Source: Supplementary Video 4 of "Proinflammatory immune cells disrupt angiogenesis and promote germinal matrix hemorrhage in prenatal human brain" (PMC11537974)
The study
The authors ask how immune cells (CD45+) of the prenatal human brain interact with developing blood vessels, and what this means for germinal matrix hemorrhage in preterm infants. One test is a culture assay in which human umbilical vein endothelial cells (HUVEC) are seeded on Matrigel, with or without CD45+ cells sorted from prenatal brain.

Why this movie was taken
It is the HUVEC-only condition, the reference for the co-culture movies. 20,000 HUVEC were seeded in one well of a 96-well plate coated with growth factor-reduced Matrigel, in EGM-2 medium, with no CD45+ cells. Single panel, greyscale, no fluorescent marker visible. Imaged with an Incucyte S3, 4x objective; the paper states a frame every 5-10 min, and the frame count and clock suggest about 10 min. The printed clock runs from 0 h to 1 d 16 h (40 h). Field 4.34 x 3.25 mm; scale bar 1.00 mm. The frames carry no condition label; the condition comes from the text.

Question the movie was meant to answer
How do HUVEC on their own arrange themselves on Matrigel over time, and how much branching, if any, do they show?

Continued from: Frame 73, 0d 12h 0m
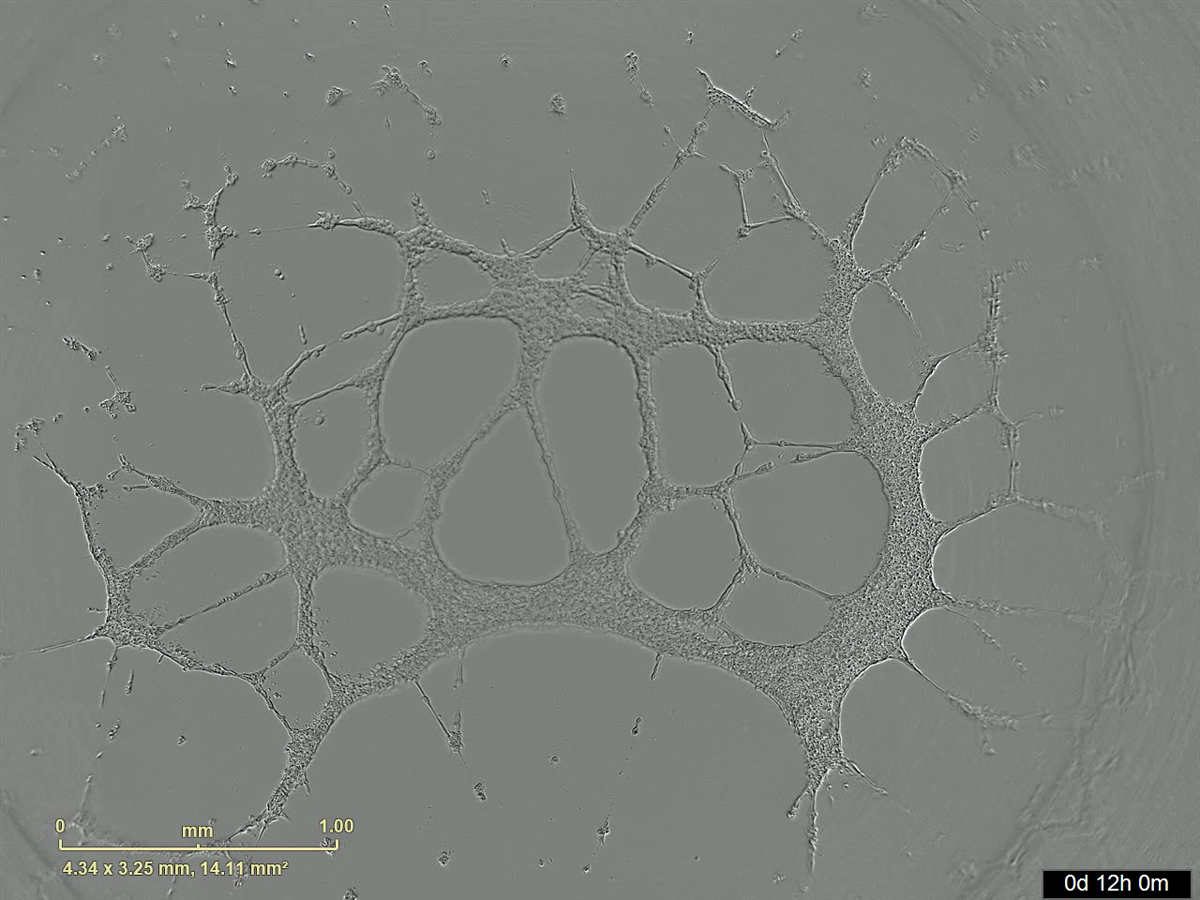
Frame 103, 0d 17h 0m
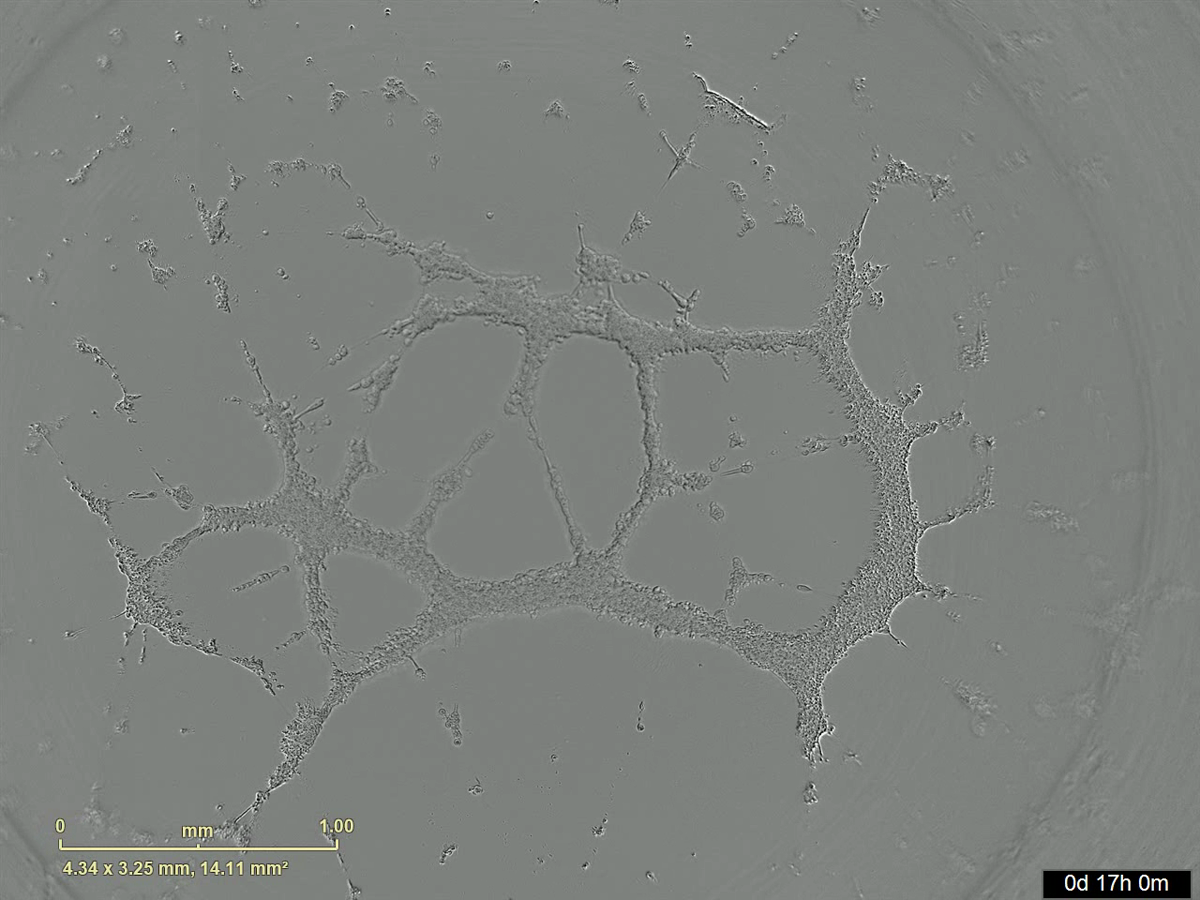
The endothelial network moves from pruning to fragmentation, though one broken cord is first repaired. In the right-central mesh, thin struts to the right band fail from about 12 h 30 min. The cord that parted there sends a tip across its roughly 0.13 mm gap between 13 h 20 min and 14 h, is continuous until about 15 h 10 min and parts again by 15 h 30 min. That bridging is too fast for ordinary crawling, so cells probably extended along a residual thread or relaxed as tension fell.

Inner losses then cluster. By 16 h 10 min the links between the left hub and the upper band have failed, as has the strut running to the right band. The diagonal cord beside the central triangular gap parts from its apex by 16 h 30 min, and by 17 h a former junction in the right-central mesh is an isolated clump. Several right-hand gaps have merged into one about 0.8 by 1 mm, while those on the left open to the outside.

Broken ends shorten into blunt, ragged stumps, consistent with actomyosin recoil after junctions or matrix grip give way. Each break probably loads the remaining cords. Thick bands persist, the lower one thinning only slightly, so failure is mainly in thin links with few cells. Rougher, beaded edges suggest HUVEC rounding up; weakened adhesion or early death could explain this, but neither is measured. Without CD45+ cells, repairs do not last.

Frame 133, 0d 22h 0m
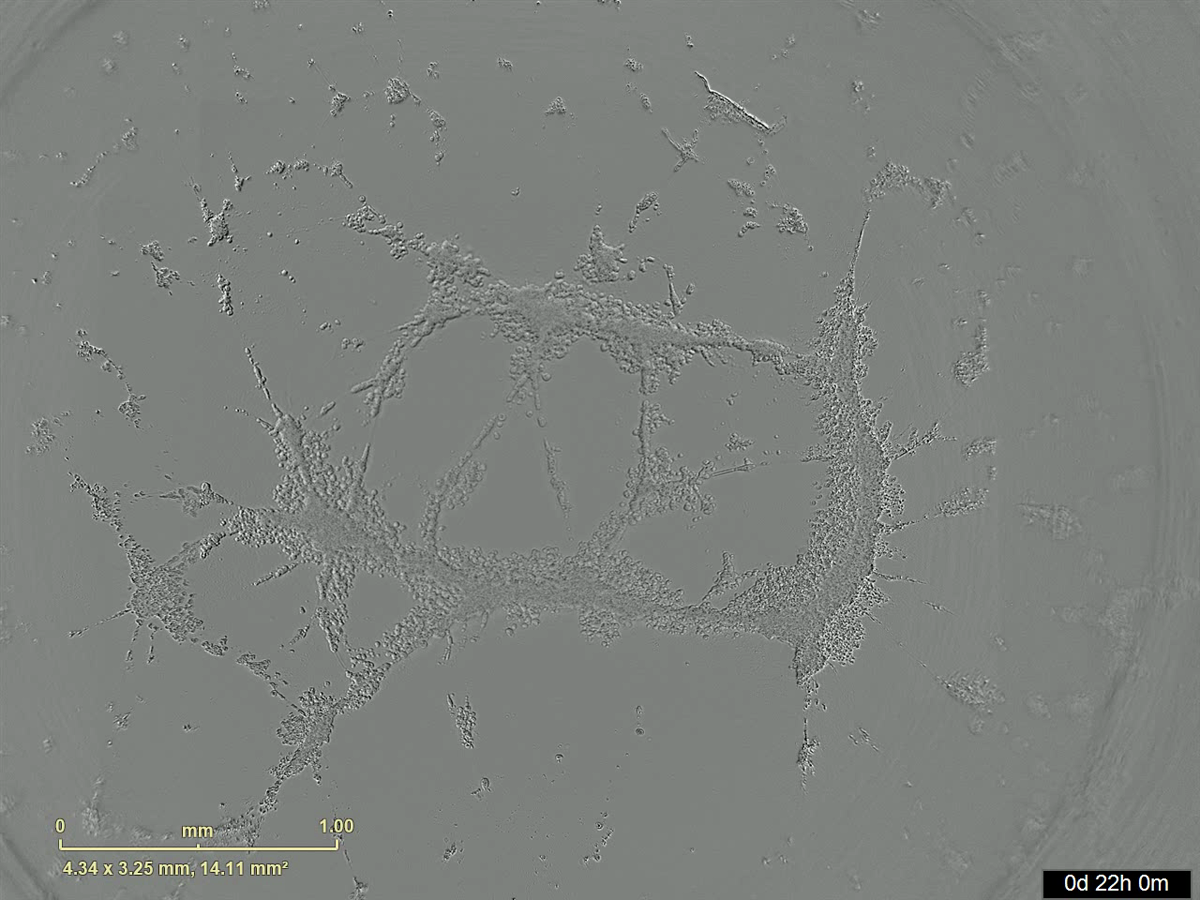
The endothelial network now loosens as well as fragments: the thick bands stop thinning and broaden, which reverses their earlier compaction. The lower band widens from about 0.13 to 0.24 mm, gradually through the interval, and the right one from about 0.16 to 0.26 mm, most clearly after about 20 h, as separate rounded HUVEC form a ragged fringe around a denser core. Weakened cell contacts or lost grip on the gel probably let cells round up and move or spill outward; proliferation or early death could contribute, but neither is measured.

Tension has not gone. The lower arch straightens, the right band shifts inward, and the lower right limb draws up by roughly 0.3 mm, leaving a fragment behind. Inner cords keep failing. The slender central cord parts near its top at about 17 h 20 min and from the lower band by about 18 h 10 min, becoming an isolated chain of cells. The right-central cord loses its upper link between 19 h 40 min and 19 h 50 min, leaving a gap of about 0.02 mm, and a strut below the left hub also fails.

A thin, straight link lies along the line of the lost strut to the right band. It grew from a cell left on that strut's residual thread, and by about 18 h 50 min hub cells reach its near end. Limited relinking along old tracks is therefore possible without CD45+ cells, but losses still dominate.

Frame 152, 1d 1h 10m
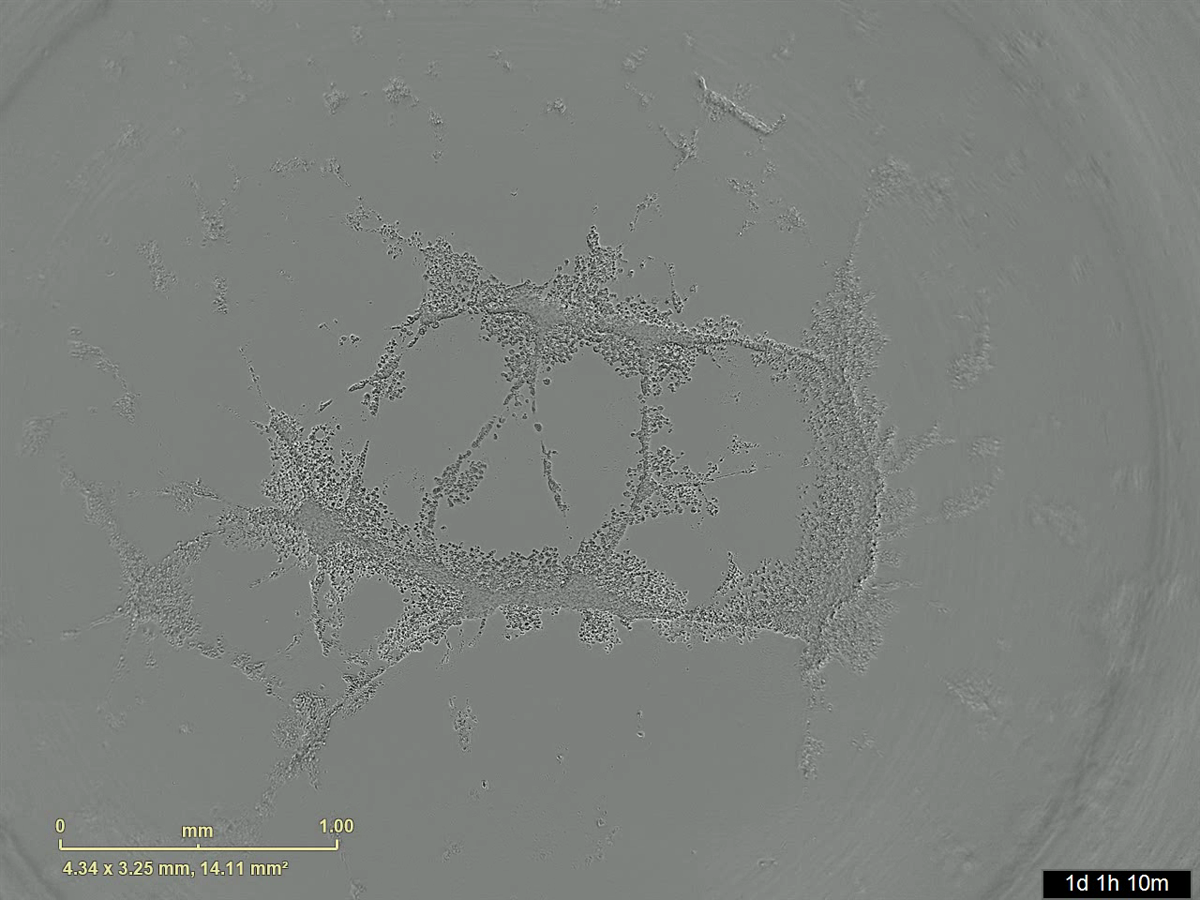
The endothelial network has stopped breaking quickly and is instead loosening slowly along a surviving frame. The main bands and the central cords keep their layout, and no major strut is clearly lost, so adhesion and residual tension probably remain close to balance now that many weak links have gone.

HUVEC along the bands still form a loose fringe of rounded cells around dense, line-like cores. Spread is modest: the right band's inner edge advances by roughly 0.05 mm, and by about 23 h 40 min fringe cells fill the narrow gap between the upper band and the clump above it. Weak contacts or poor matrix grip probably let cells shift outward, though migration, proliferation and early death cannot be separated. The darker, beaded cells at the end are largely a focus effect, so they do not mark sudden death.

The thin link toward the right band does not thicken into a cord, weakening the earlier suggestion of relinking. Without CD45+ cells, no clear sprouting restores the mesh.

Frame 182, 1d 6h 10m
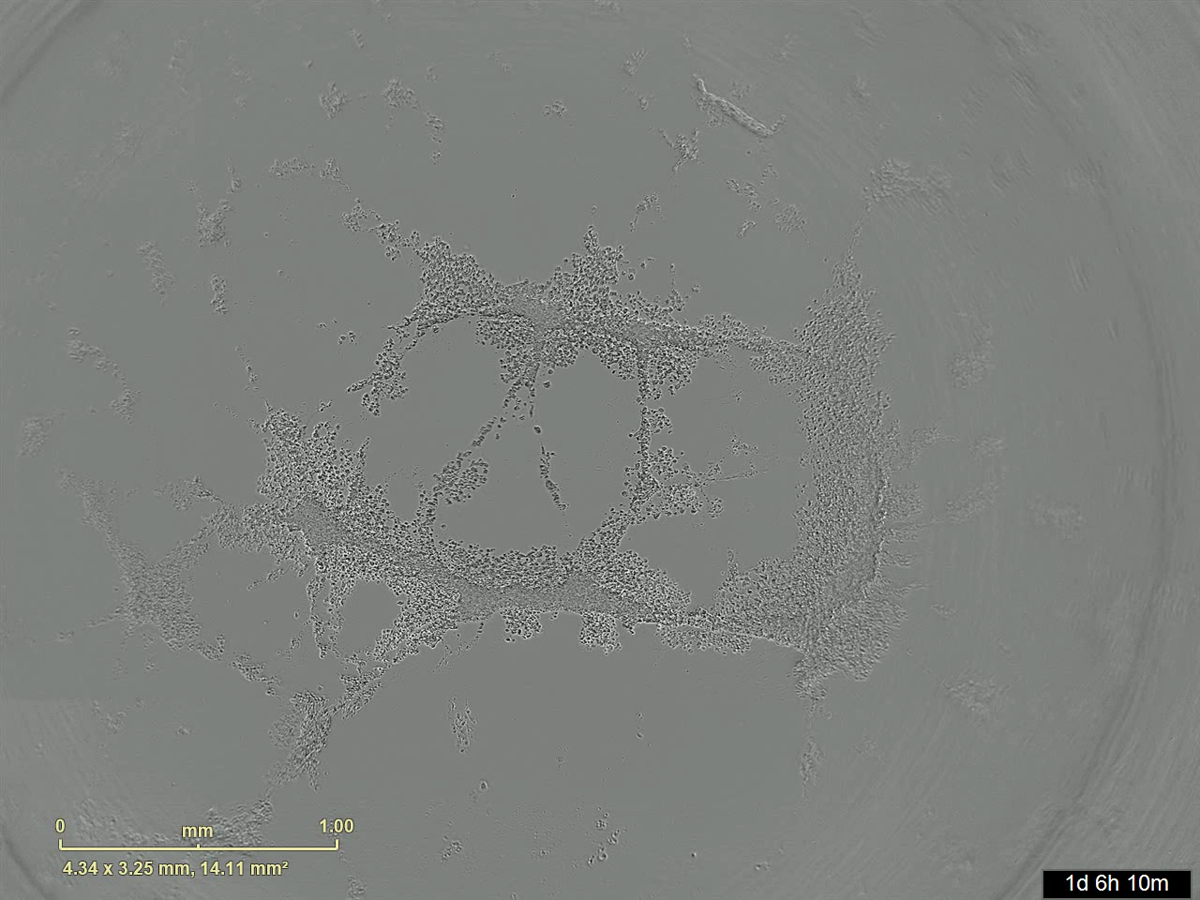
The endothelial network is now almost static, with the loosening seen earlier nearly stalled. Over five hours the main bands, the central cords and even small clumps outside the frame keep their places to within about 10 µm, and no strut clearly breaks or forms. The right-central cord's open upper gap neither closes nor widens. The slender central cord, already separated at both ends, does not visibly shorten or gather into a clump. A strongly contractile chain with free ends would be expected to draw together, so actomyosin pull has probably weakened. Alternatively, grip on the gel may hold these cells in the shape left by earlier pulling.

Most HUVEC along the bands stay rounded and crowded around denser cores. The right band and the lower right junction broaden slightly at most, within the uncertainty of the shifting focus. So little spread argues against brisk migration or growth, but quiescent and dying cells cannot be told apart without a viability marker. Without CD45+ cells, no clear sprouting renews the mesh.

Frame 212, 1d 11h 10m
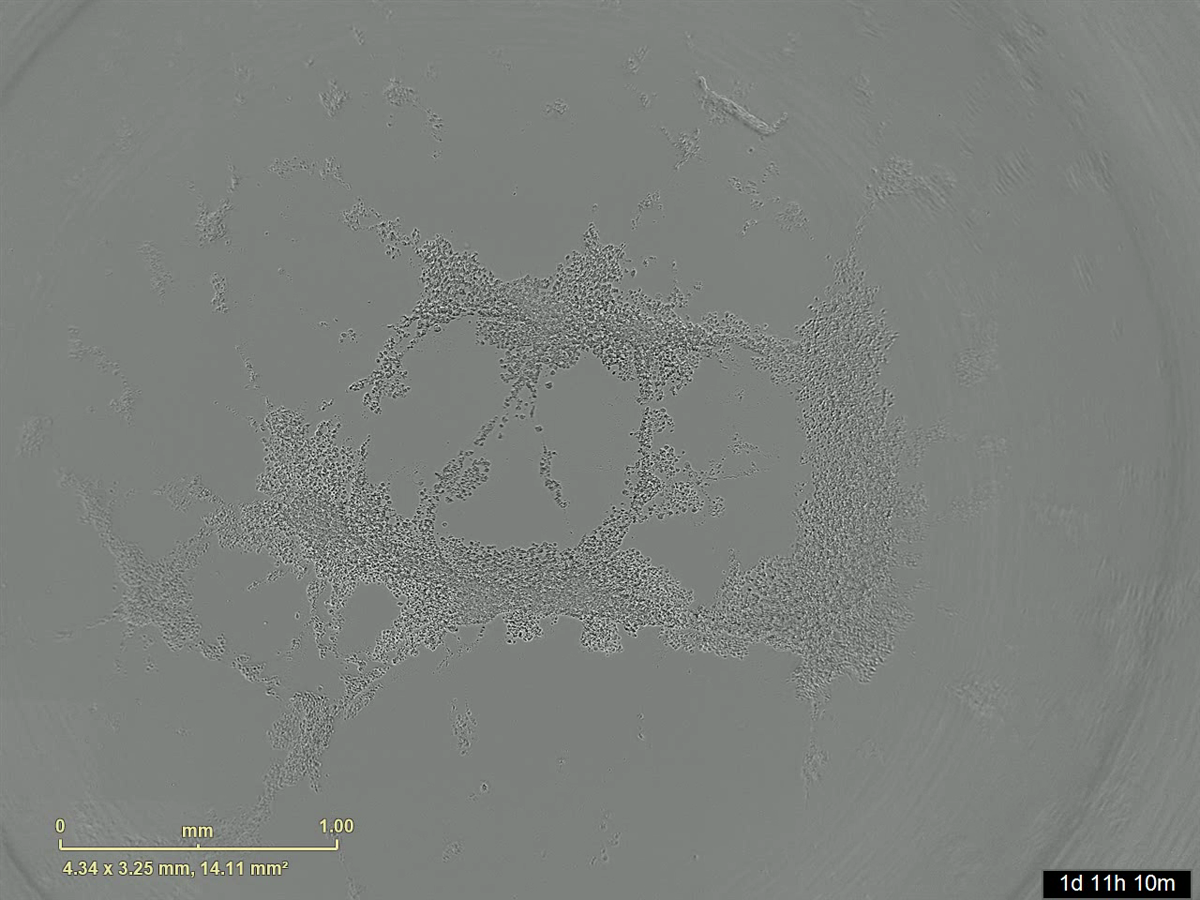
The endothelial bands lose their dense cores while the layout of the network stays almost fixed. The smooth, line-like cores that ran along the upper and lower right bands and the right band give way gradually to evenly packed, rounded HUVEC. Views taken at similar focus show the same fading between about 1 d 6 h 30 min and 1 d 10 h 40 min, so focus alone does not explain it. Cells within the cores are probably losing their tight, aligned packing, or loosened cells have spread over them.

The inner cords do not move noticeably. The right-central cord's upper gap stays open and about as narrow as before, with no further retraction. The slender central chain keeps its place but looks more kinked, which fits slack rather than taut cells, although its ends were already free.

Along the right band's outer edge, short projections and a rounded fringe mark sites of former outer strands. They were present earlier and broaden only slowly, so neither rapid spreading nor new sprouting is shown. Late exhaustion of contacts, matrix grip or cell health could underlie this loosening; none is measured. Without CD45+ cells, the HUVEC still form no clear new branches.

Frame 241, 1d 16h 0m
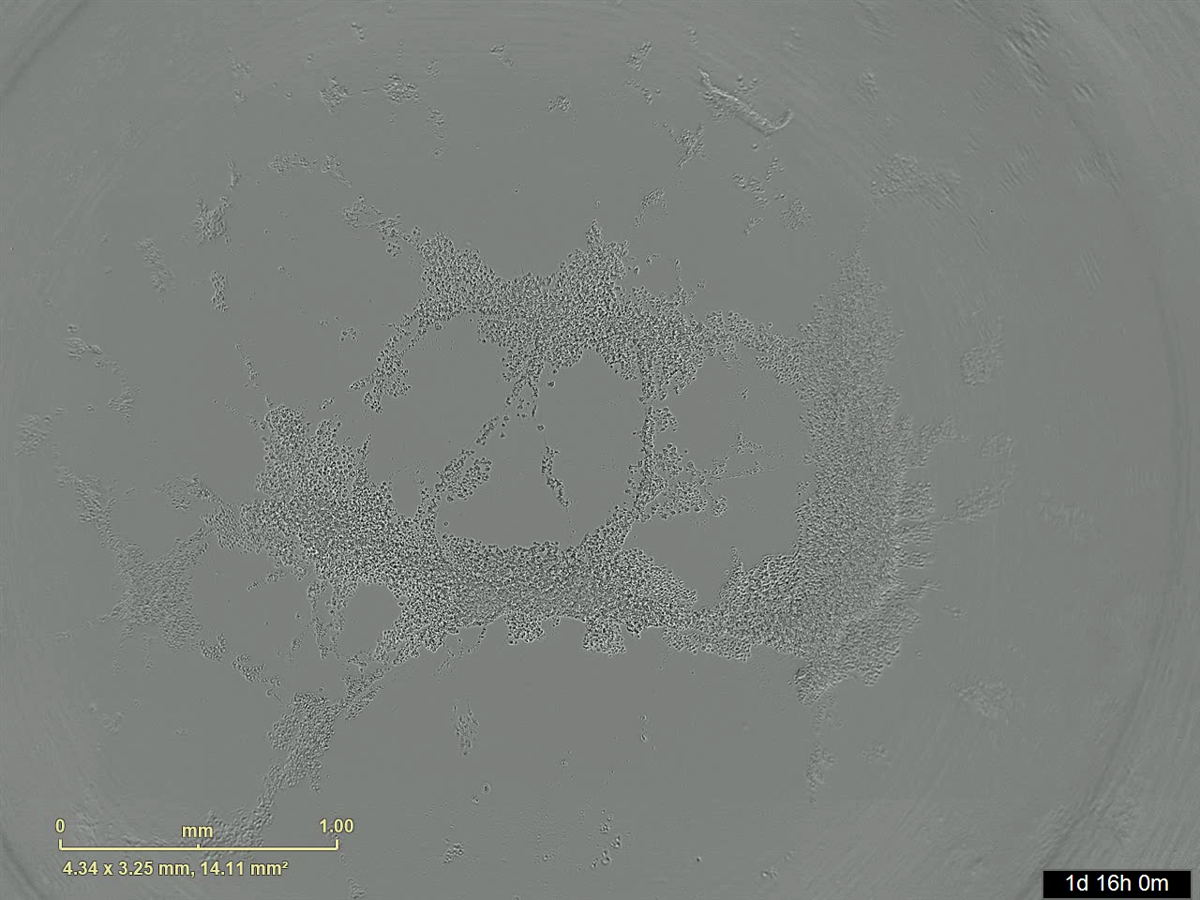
The endothelial network ends the movie essentially static. Over nearly five hours the thick bands, the remaining inner cords and even isolated outer clumps keep their places to within about 10 µm, with no clear break or new branch. The right-central cord's narrow upper gap is still open, and the slender central chain, free at both ends, stays kinked and does not gather into a clump. This still suggests weak actomyosin pull, a gel holding its earlier deformation, or both.

The bands now consist almost throughout of packed, rounded HUVEC. When focus shifts, as at 1 d 12 h and 1 d 15 h 10 min, only faint traces of the former smooth cores appear, so their loss seems genuine and lasting. It probably means that cells once aligned and tightly joined within the bands have loosened from one another.

The finger-like projections along the right band's outer edge keep their number and places. They lie where strands once ran outward, so they are better read as remnants with rounded cells clustered on them than as sprouts.

Without CD45+ cells, HUVEC branch early, then coarsen, prune and fragment, leaving a few broad, mostly rounded bands. Whether these cells are quiescent or dying remains unknown.

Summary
HUVEC turn a scattered layer into a network by gripping the laminin-rich gel, linking to neighbours and pulling, although integrins, junctions and actomyosin force are inferred here. Round cells at 0 h collect around bare patches and begin to flatten by 30 min; by 40 min to 1 h 20 min many have elongated and bridged narrow gaps. Slender branched strands form mainly where cells are sparse, while the crowded centre stays broad and multicellular. The lower margin is already retreating by 2 h, and by 3 h 20 min the whole layer draws inward. Between 4 and 10 h, large gaps widen, small ones close and crowded cells compact into thick bands and thin cords. The thinnest links fail from about 3 h 40 min, an established inner cord at 11 h 40 min, and many more from about 15 h 20 min to 17 h, with further inner breaks until about 20 h. A few broken links rejoin for a time. From about 17 h the bands broaden into rounded cells. From about 25 h to 40 h the layout barely changes, although the bands' dense cores fade. Brief blank frames were almost certainly missed focus.

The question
HUVEC alone do branch, but the branching is transient. They form an early many-celled mesh (1 h 20 min, 3 h 30 min), coarsen it into fewer, larger meshes (7-12 h), then lose cords (17-20 h) and end as a few broad bands, short remnants and isolated clumps (1 d 16 h). Repairs do not last, and no clear sprouting is seen.

The movie answers the arrangement question clearly, but the amount of branching only partly: focus changes hide thin strands, branch points were not counted, and this is one well. It cannot show what CD45+ cells do without matched co-culture movies. In Supplementary Video 5 of the same series, whose frames carry no condition label, a corded network lasts to 48 h, so fragmentation is not inevitable in this assay.

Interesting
First, large gaps grow while small ones close, and sparse areas branch where dense ones form bands. Local density may set how tension is shared. I am confident of the pattern, less of its cause. Graded seeding, embedded beads for traction mapping and blebbistatin would test it.

Second, the bands broaden from about 17 h, reversing compaction, and their smooth cores later turn into packed round cells; the right one goes from 0.16 mm at 17 h to about 0.26 mm by 22 h. Lost cohesion, weaker contractility, proliferation or early death could explain this. Broadening is fairly certain, its cause open. VE-cadherin and phospho-myosin staining, EdU, and live caspase and viability dyes would separate these.

Third, thin links break, and some rejoin: one inner cord parts at 11 h 40 min, bridges a gap of about 0.13 mm in roughly 40 min, and fails again by 15 h 30 min. Bridging that fast suggests cells extending along a residual thread rather than crawling, which is tentative. Later gaps stay open and isolated chains hardly move, so tension may have faded or the gel may hold the remnants. Fluorescently labelled matrix, and laser-cutting cords at 10, 17 and 30 h with recoil and bead displacement measured, would test it.

